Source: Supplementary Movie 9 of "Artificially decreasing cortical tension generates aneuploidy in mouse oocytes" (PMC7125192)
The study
The authors lower the tension of the cortex of mouse oocytes with constructs that force actin nucleation there, and use live imaging, laser ablation and mechanical measurements to ask what this does to the first meiotic division.

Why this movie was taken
It is part of a check on microtubules early in spindle formation. Left panel, control oocyte; right panel, oocyte expressing cVCA, a cortex-targeted construct that drives Arp2/3-dependent actin nucleation and lowers cortical tension ("extra-soft"). Both express EB3-GFP, which marks growing microtubule plus ends, shown in black on a light background; moving EB3 spots are called comets. Both were treated with Monastrol, which stops the spindle becoming bipolar, so the microtubules form a single aster (monoaster). One Z-plane, one image every 250 ms for about 5 s, starting 2 h after nuclear envelope breakdown. Scale bar 10 µm.

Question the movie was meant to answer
How do microtubule growth and the microtubule aster in a cVCA oocyte compare with those in a control?

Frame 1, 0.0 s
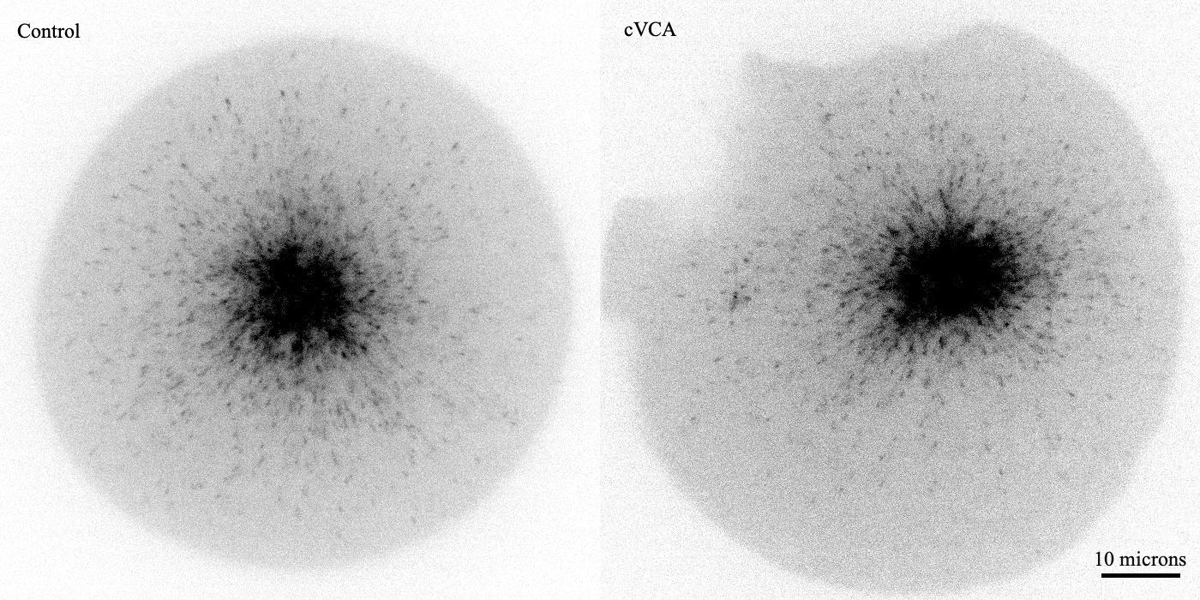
Both oocytes have built a single radial microtubule array, the state expected when Monastrol inhibits kinesin-5 (Eg5, KIF11), the motor that slides antiparallel microtubules apart. Mouse oocytes lack centrioles and nucleate microtubules from acentriolar organizing centres (MTOCs), helped by signals from the chromosomes, which are unlabelled here. In other mouse oocytes Monastrol made the MTOCs merge after nuclear envelope breakdown into one large MTOC at the centre of a monoaster [PMC4501430]. EB3 binds the stabilized cap of growing plus ends and leaves when growth stops, so each comet reports one polymerizing end, not a whole microtubule. A monoaster simplifies the geometry: plus ends should mostly grow outward, allowing comparison of nucleation, growth speed and reach.

The experiment asks whether cortical Arp2/3-driven actin, and the low tension it causes, also alters microtubules deep in the cytoplasm. In both cells a core too dense to resolve, roughly 15 µm wide, is surrounded by radially elongated comets that thin out toward the cortex. The control is round and its aster is central. The cVCA oocyte has an indented outline, which could reflect its soft cortex, and its slightly elongated aster lies about 7 µm off-centre, so the cortex is about 30 µm away on one side and about 45 µm on the other. Comets are few in that far cytoplasm, mostly because it is so distant: at equal distance from the aster, density is about the same as in the control. A small EB3 group sits apart from the aster, perhaps at a separate organizing centre. One optical plane cannot settle these differences, and growth speed requires later frames.

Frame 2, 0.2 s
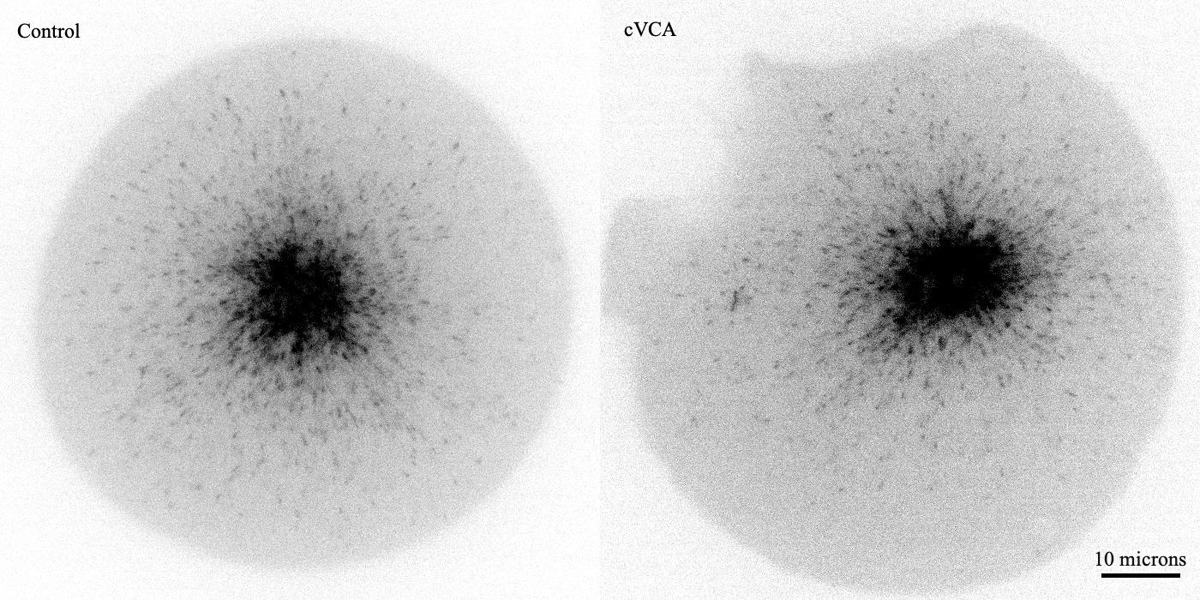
Plus ends in both oocytes already grow outward within this quarter second, while the dense cores and the outlines of the two cells stay unchanged. Taken together, the halo comets shift away from the core by about 0.12 µm in the control and 0.13 µm in the cVCA oocyte, close to 0.5 µm/s. That is about 15 tubulin dimers per protofilament, roughly 200 for a 13-protofilament microtubule, and well below the length of a comet, so the advance is hard to see in any single one. It is somewhat faster than the mean of about 0.33 µm/s for EB3 comets in a cultured human cell line [PMC8606533]. Small changes in comet darkness are not evidence of catastrophe or new nucleation, since an end that drifts slightly out of the plane would look the same.

In the cVCA oocyte, the small EB3 group apart from the aster persists in place, so it is not single-frame noise, though a separate organizing centre remains a guess. The two oocytes show no difference in growth over so short a step.

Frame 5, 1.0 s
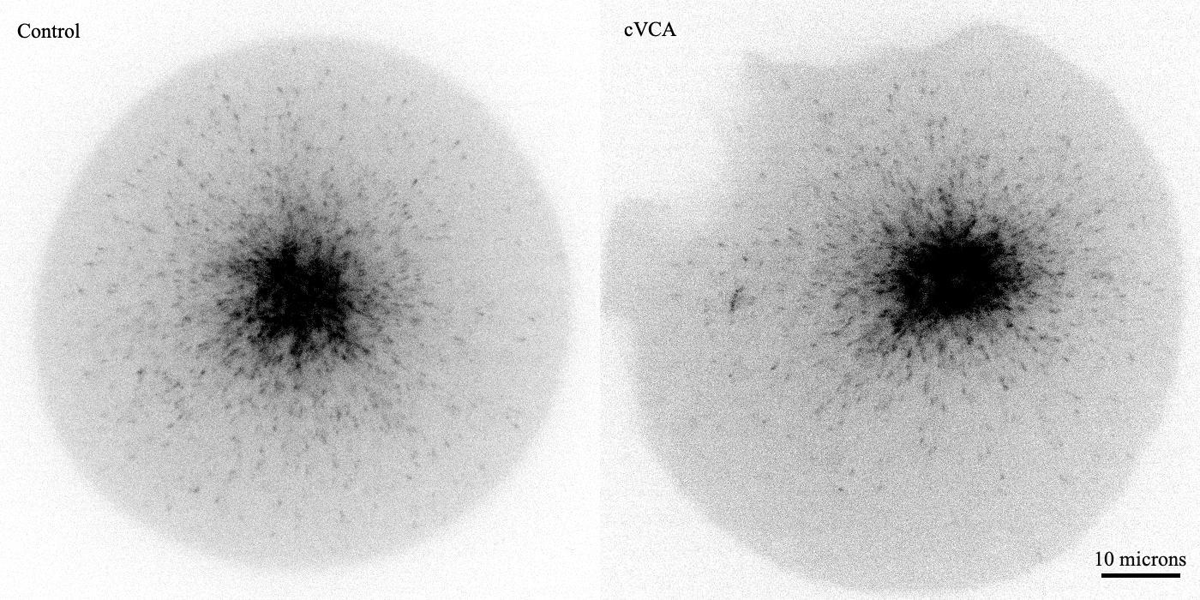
Plus ends in both oocytes keep polymerizing while the asters around them hold a steady form. Over 0.75 s the halo comets, taken together, move away from the core by about 0.40 µm in the control and 0.42 µm in the cVCA oocyte, and isolated comets outside the crowded halo can be followed over similar distances. This fits microtubules anchored toward the core and growing by tubulin addition at their outer ends, so actin nucleation at the cortex has neither stopped growth nor reversed its polarity.

Both populations therefore grow at roughly 0.55 µm/s, with no difference between the cells larger than the spread among individual ends. The separate EB3 group in the cVCA oocyte is a streak about 3 µm long that stays put while the free comets around it advance. This mildly favours a small fixed bundle or organizing centre over one travelling end.

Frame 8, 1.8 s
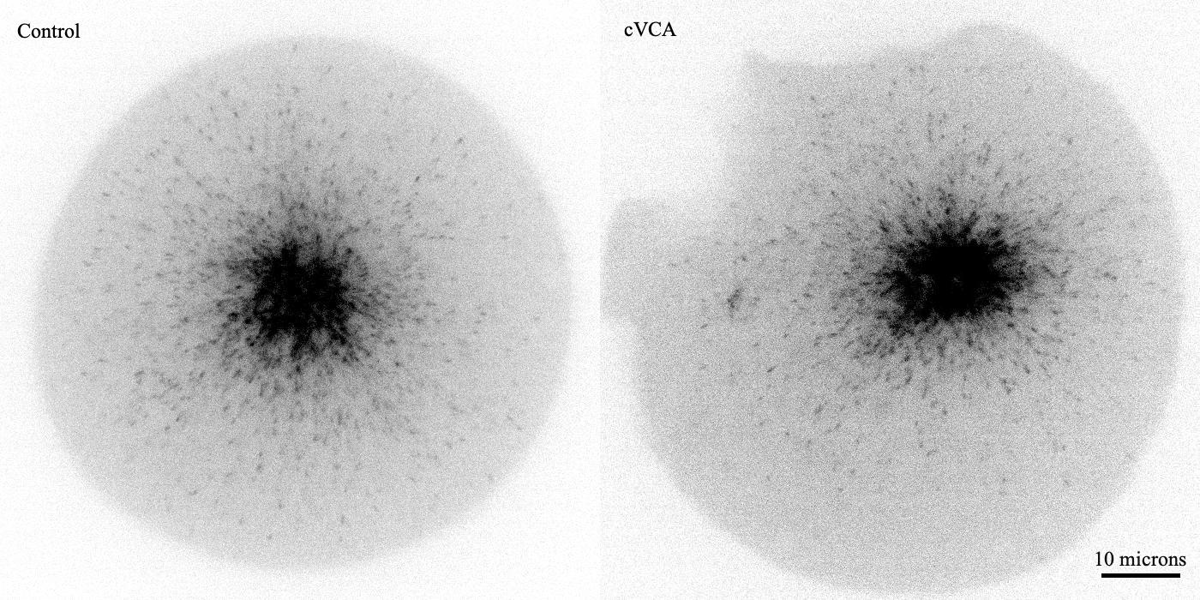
Microtubules in both oocytes keep growing outward from a stable monoaster, so nucleation and loss of growing ends appear roughly balanced over this short interval. The halo comets shift away from the core by about 0.40 µm in the control and 0.46 µm in the cVCA oocyte in 0.75 s, while both cores keep their position and shape. The movement is therefore at the plus ends, with no visible displacement of the aster, and cortical Arp2/3 activity has no strong effect on polymerization so far.

The separate EB3 group in the cVCA oocyte now behaves like a source of microtubules. The streak itself stays in place, but a faint comet just beside it moves off toward the main aster by roughly 0.5 µm, against the outward flow of almost every other end nearby. A microtubule growing from the main aster would not do this, so the group probably nucleates or anchors microtubules of its own, as an MTOC left outside the monoaster would.

Small, less dense pockets lie inside both cores. One in the cVCA core, on the side facing the separate group, has grown paler since the start. Unlabelled chromosomes may exclude microtubules there, or bundles may be moving apart.

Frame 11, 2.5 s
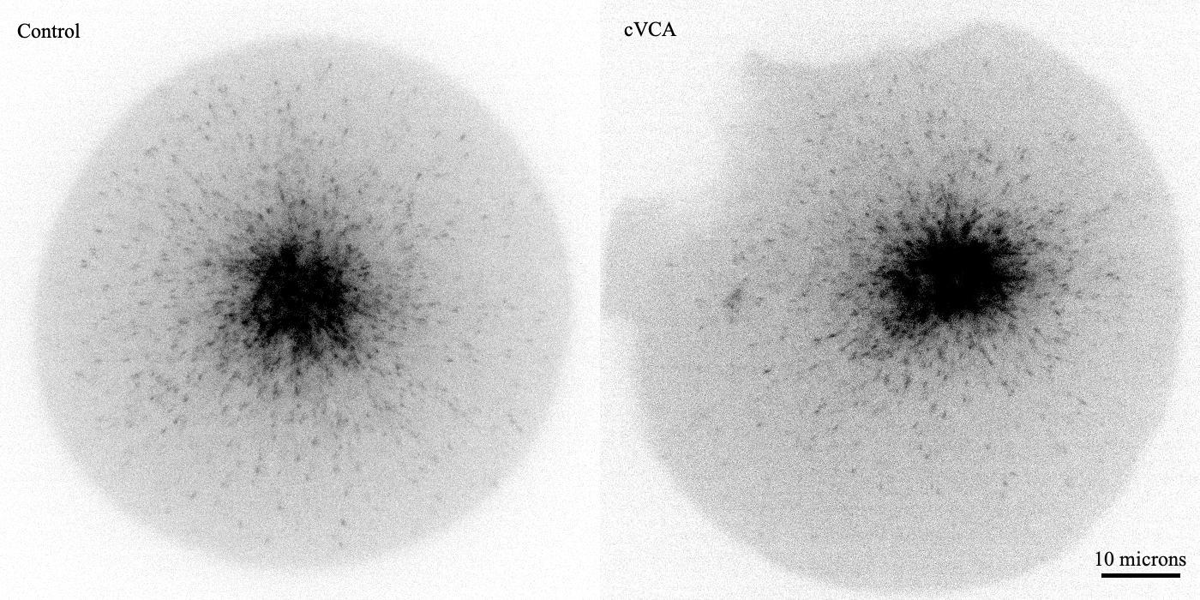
Plus ends in both oocytes continue to add tubulin and advance from stationary asters, by about 0.41 µm in the control and 0.44 µm in the cVCA oocyte over 0.75 s. That is about 0.55–0.6 µm/s in each. Individual ends vary far more than the two cells do: some advance at 0.8 µm/s and others barely shift, perhaps because their microtubules tilt out of the plane or have paused.

The separate EB3 group in the cVCA oocyte changes form while keeping its place: the compact streak spreads and dims, and spots splay out on the side away from the main aster. The comet that left it earlier goes on growing toward the main aster, by another half micrometre, and now lies about 3 µm from the group. A bundle lying passively in the plane would not send an end off in this direction, which strengthens the reading of a second small organizing centre. Both cores and both cell outlines hold steady, giving no sign of cortical movement dragging the aster over this interval.

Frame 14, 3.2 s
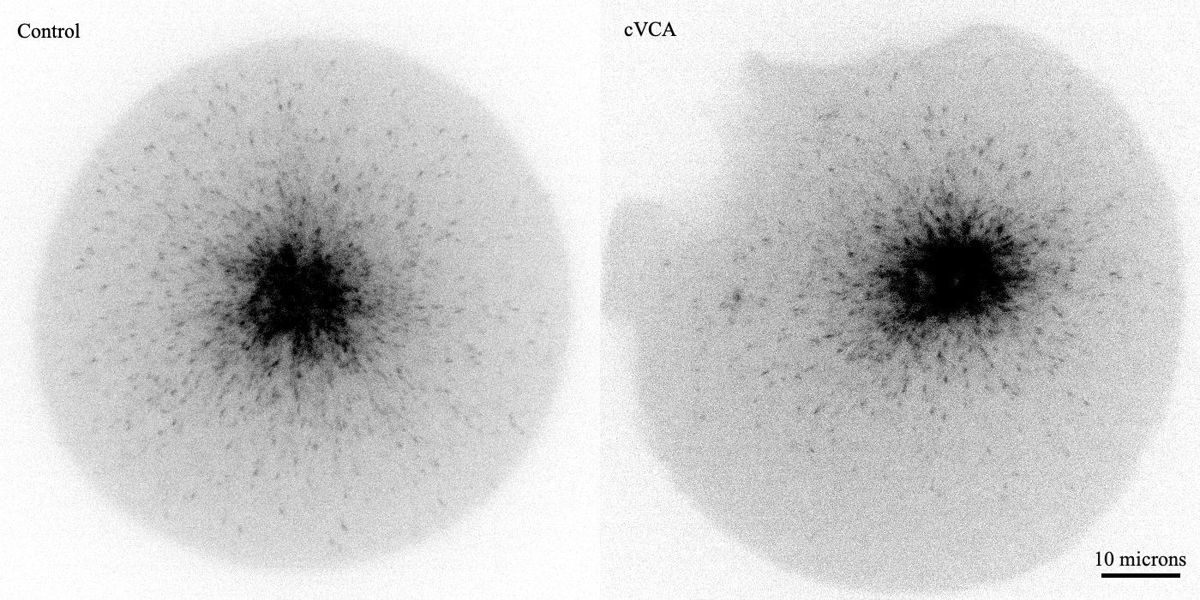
Plus ends grow outward at the same pace in both oocytes: the halo comets advance by about 0.42 µm in 0.75 s in each, or 0.56 µm/s. Tubulin addition is clearly not arrested or greatly altered by Arp2/3 activity at the cortex. A shared growth rate would be expected if polymerization is set mainly by cytoplasmic tubulin and plus-end regulators rather than by cortical tension. A modest difference could still hide in the spread of single ends.

The separate EB3 group in the cVCA oocyte collapses from a splayed streak into a compact spot, and ends move off from it in more than one direction. One comet keeps growing toward the main aster, and another leaves on the opposite side, toward the nearby cortex. Divergent growth from one fixed point is what a small organizing centre would produce, so the group is most likely a miniature second aster. Its shortening may mean that some of its microtubules stopped growing or left the plane. Both main cores stay in place.

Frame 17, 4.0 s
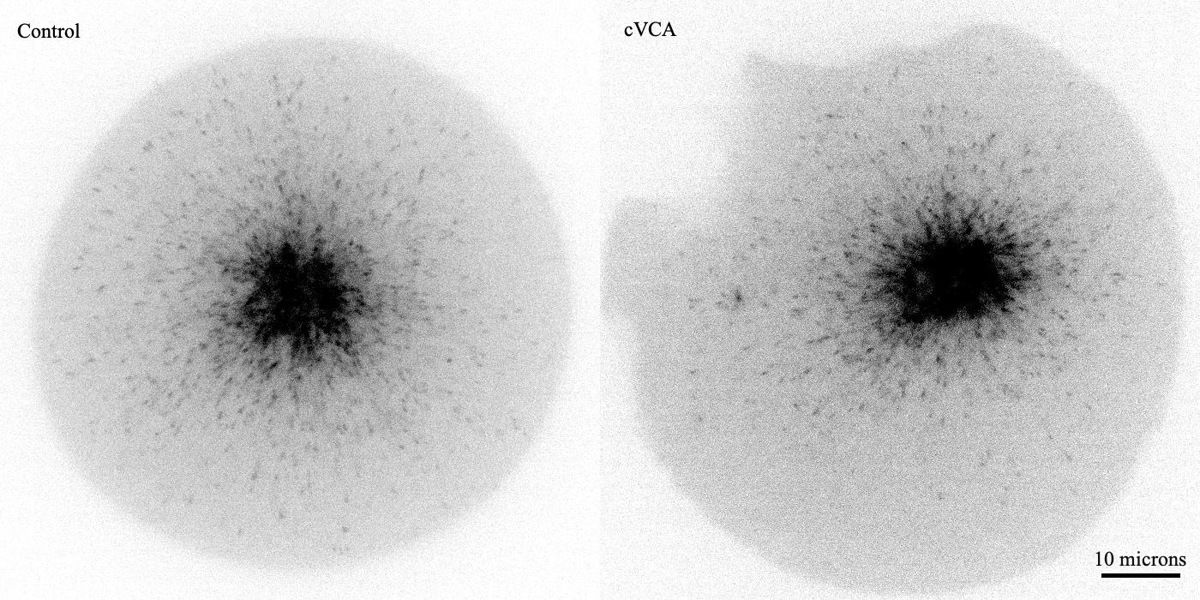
The monoasters in both oocytes remain near steady state, with plus ends growing outward from cores that do not move. The halo comets advance by about 0.42 µm in the control and 0.47 µm in the cVCA oocyte over 0.75 s, again close to 0.6 µm/s. On the flank of the cVCA aster a dark radial streak a few micrometres long travels outward at about the same rate, probably several plus ends following one another along a bundle.

The control also has an EB3 patch at the edge of its core, about 8 µm from the centre, that shifts by less than 0.2 µm while free comets farther out move on. It is probably a microtubule bundle whose overlapping plus ends blur together, or a slowly growing end. Being nearly stationary is therefore not special to cVCA, but the separate cVCA group differs in kind: it lies far from the core and ends continue to leave it both toward the main aster and away from it, by about half a micrometre in this interval. Whether its presence has anything to do with low cortical tension cannot be told from one cell.

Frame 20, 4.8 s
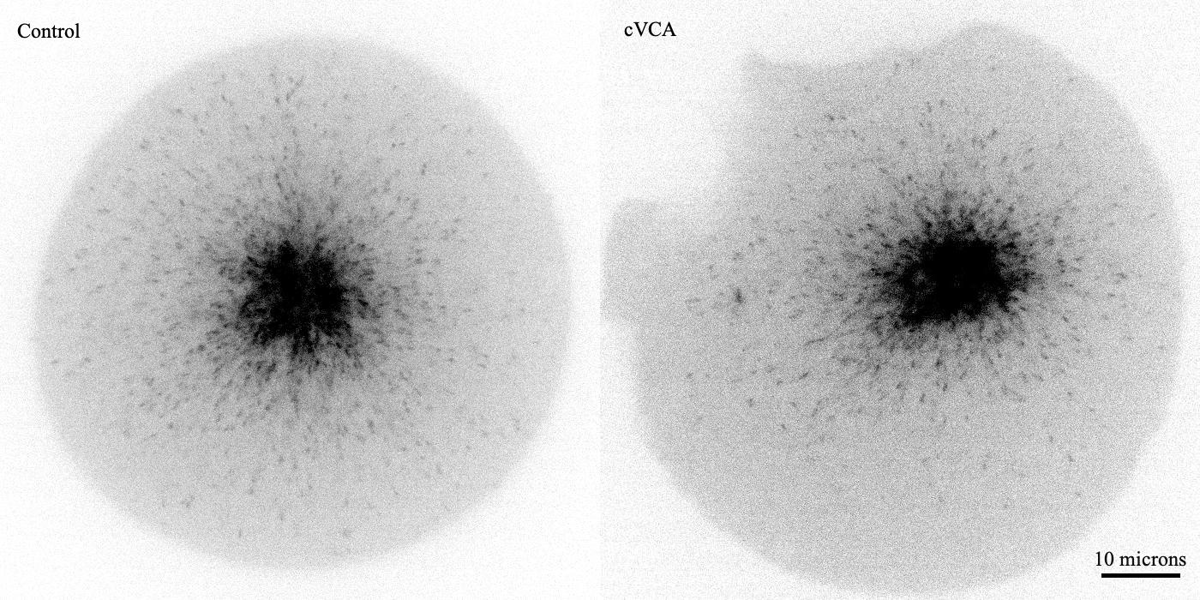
Plus ends in both oocytes keep polymerizing outward from stationary monoasters, by about 0.36 µm in the control and 0.44 µm in the cVCA oocyte over 0.75 s. Typical tracked ends move at 0.5 µm/s in each cell, and a few at up to 0.8 µm/s, so the movie gives no sign that cortical Arp2/3 activity alters tubulin addition in the cytoplasm.

At this pace an end covers only about 2.5 µm in the whole movie and would need some 55 s to cross from the edge of the control core to the cortex. The movie therefore samples growth speed but not microtubule lifetime or slow changes in aster size, and one cell per condition cannot tie the off-centre cVCA aster to its soft cortex.

The separate cVCA group is now a compact, stationary spot. The comet growing from it toward the main aster has reached about 4 µm from it, so a single end has been growing on this reversed course for several seconds, at the same rate as ends of the main aster. The slow EB3 patch at the edge of the control core is still in place.

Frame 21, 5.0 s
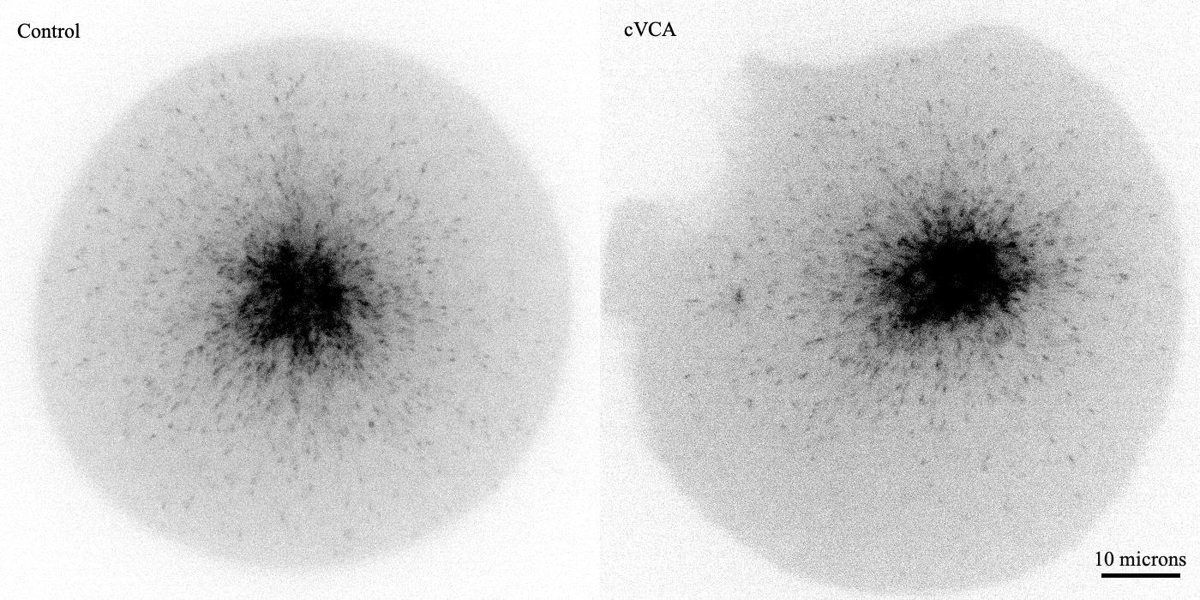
Growth simply continues in both oocytes through this last quarter second: the halo comets move outward by about 0.12 µm in each cell, or some 15 dimers per protofilament, while both monoasters hold their cores, radial halos and positions. Comets that darken or fade around the control core over so short a step cannot be read as starts or ends of growth. The separate EB3 group in the cVCA oocyte is still in place, with the comet that left it toward the main aster still visible about 4 µm away.

Overall, both oocytes sustain a radial aster whose plus ends grow outward at about 0.5–0.6 µm/s. Arp2/3 activity at the cortex therefore probably leaves microtubule growth largely intact. The clearest qualitative difference is the probable second, much smaller nucleation site in the cVCA oocyte, which one cell and one plane cannot attribute to cVCA. Modest differences in speed, nucleation or comet density would need tracking across many oocytes.

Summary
In both oocytes, microtubules form one radial array because Monastrol blocks kinesin-5, which would otherwise help separate the poles. EB3 marks only growing plus ends, so the dense core shows where these ends are crowded and the comets show polymerization into the cytoplasm. At 0.0 s, each aster already has a core about 15 µm wide and a halo that thins toward the cortex. From the first quarter second to 5.0 s, the halo comets in both cells move outward without interruption, about 0.4–0.5 µm in every 0.75 s, while the cores stay put. Tracked ends have a median near 0.5 µm/s in both, and comets in each halo taken together advance at about 0.5–0.6 µm/s. The halos and cores keep their organisation, so the asters behave as near-steady structures whose plus ends keep growing. In the cVCA oocyte, a small EB3 group far from the aster sends ends of its own toward the main aster and away from it from about 1–2 s on. Five seconds is too short to show aster assembly, centring or microtubule lifetime.

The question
The movie largely answers it for growth in these two cells. The cVCA oocyte, like the control, keeps a dense monoaster whose plus ends grow outward at the same rate within the spread of single ends, and comet density at a given distance from the aster is also similar. Forcing actin nucleation at the cortex therefore does not visibly arrest, slow or disorganise microtubule growth here. The authors report the same across oocytes: comparable growth rates, microtubule densities and monoaster sizes. The cVCA aster is more off-centre and slightly elongated, and a second small focus lies outside it. One cell per condition and one plane cannot link these differences to cVCA, or exclude modest changes in speed, nucleation or aster size. Cortical tension itself was not measured here.

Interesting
The small EB3 group lies about 28 µm from the centre of the cVCA aster and persists from 0.0 to 5.0 s. It begins as a streak about 3 µm long, spreads near 2.5 s and condenses into a compact spot by about 3.2 s. One comet leaves it toward the main aster at about 0.55 µm/s, against the general flow, and others leave on the opposite side, so it is very probably a second nucleation site. The likeliest candidate is an acentriolar MTOC that did not join the monoaster; cytoplasmic MTOCs are known in mouse oocytes, and under Monastrol the others merge into one [PMC4501430]. A stray chromosome is less likely but not excluded. Pericentrin or Cep192 labelling together with DNA, in many control and cVCA oocytes, would test this.

The cVCA aster lies about 7 µm off-centre. Altered cytoplasmic actin forces could displace it, but so could cell shape or chance. The indented outline looks like real cell shape, since another cVCA oocyte in this study is also dented. My confidence in a cVCA effect on position is low. Three-dimensional aster positions over hours, in many oocytes with and without actin drugs, would test it.

Paler pockets occur inside both cores, over a similar total area, and one in the cVCA core grows steadily paler during the movie. Chromosomes may exclude microtubules there, bundles may be moving apart, or the plane may have shifted slightly. This is a weak guess, testable by imaging DNA with EB3 through the whole aster.

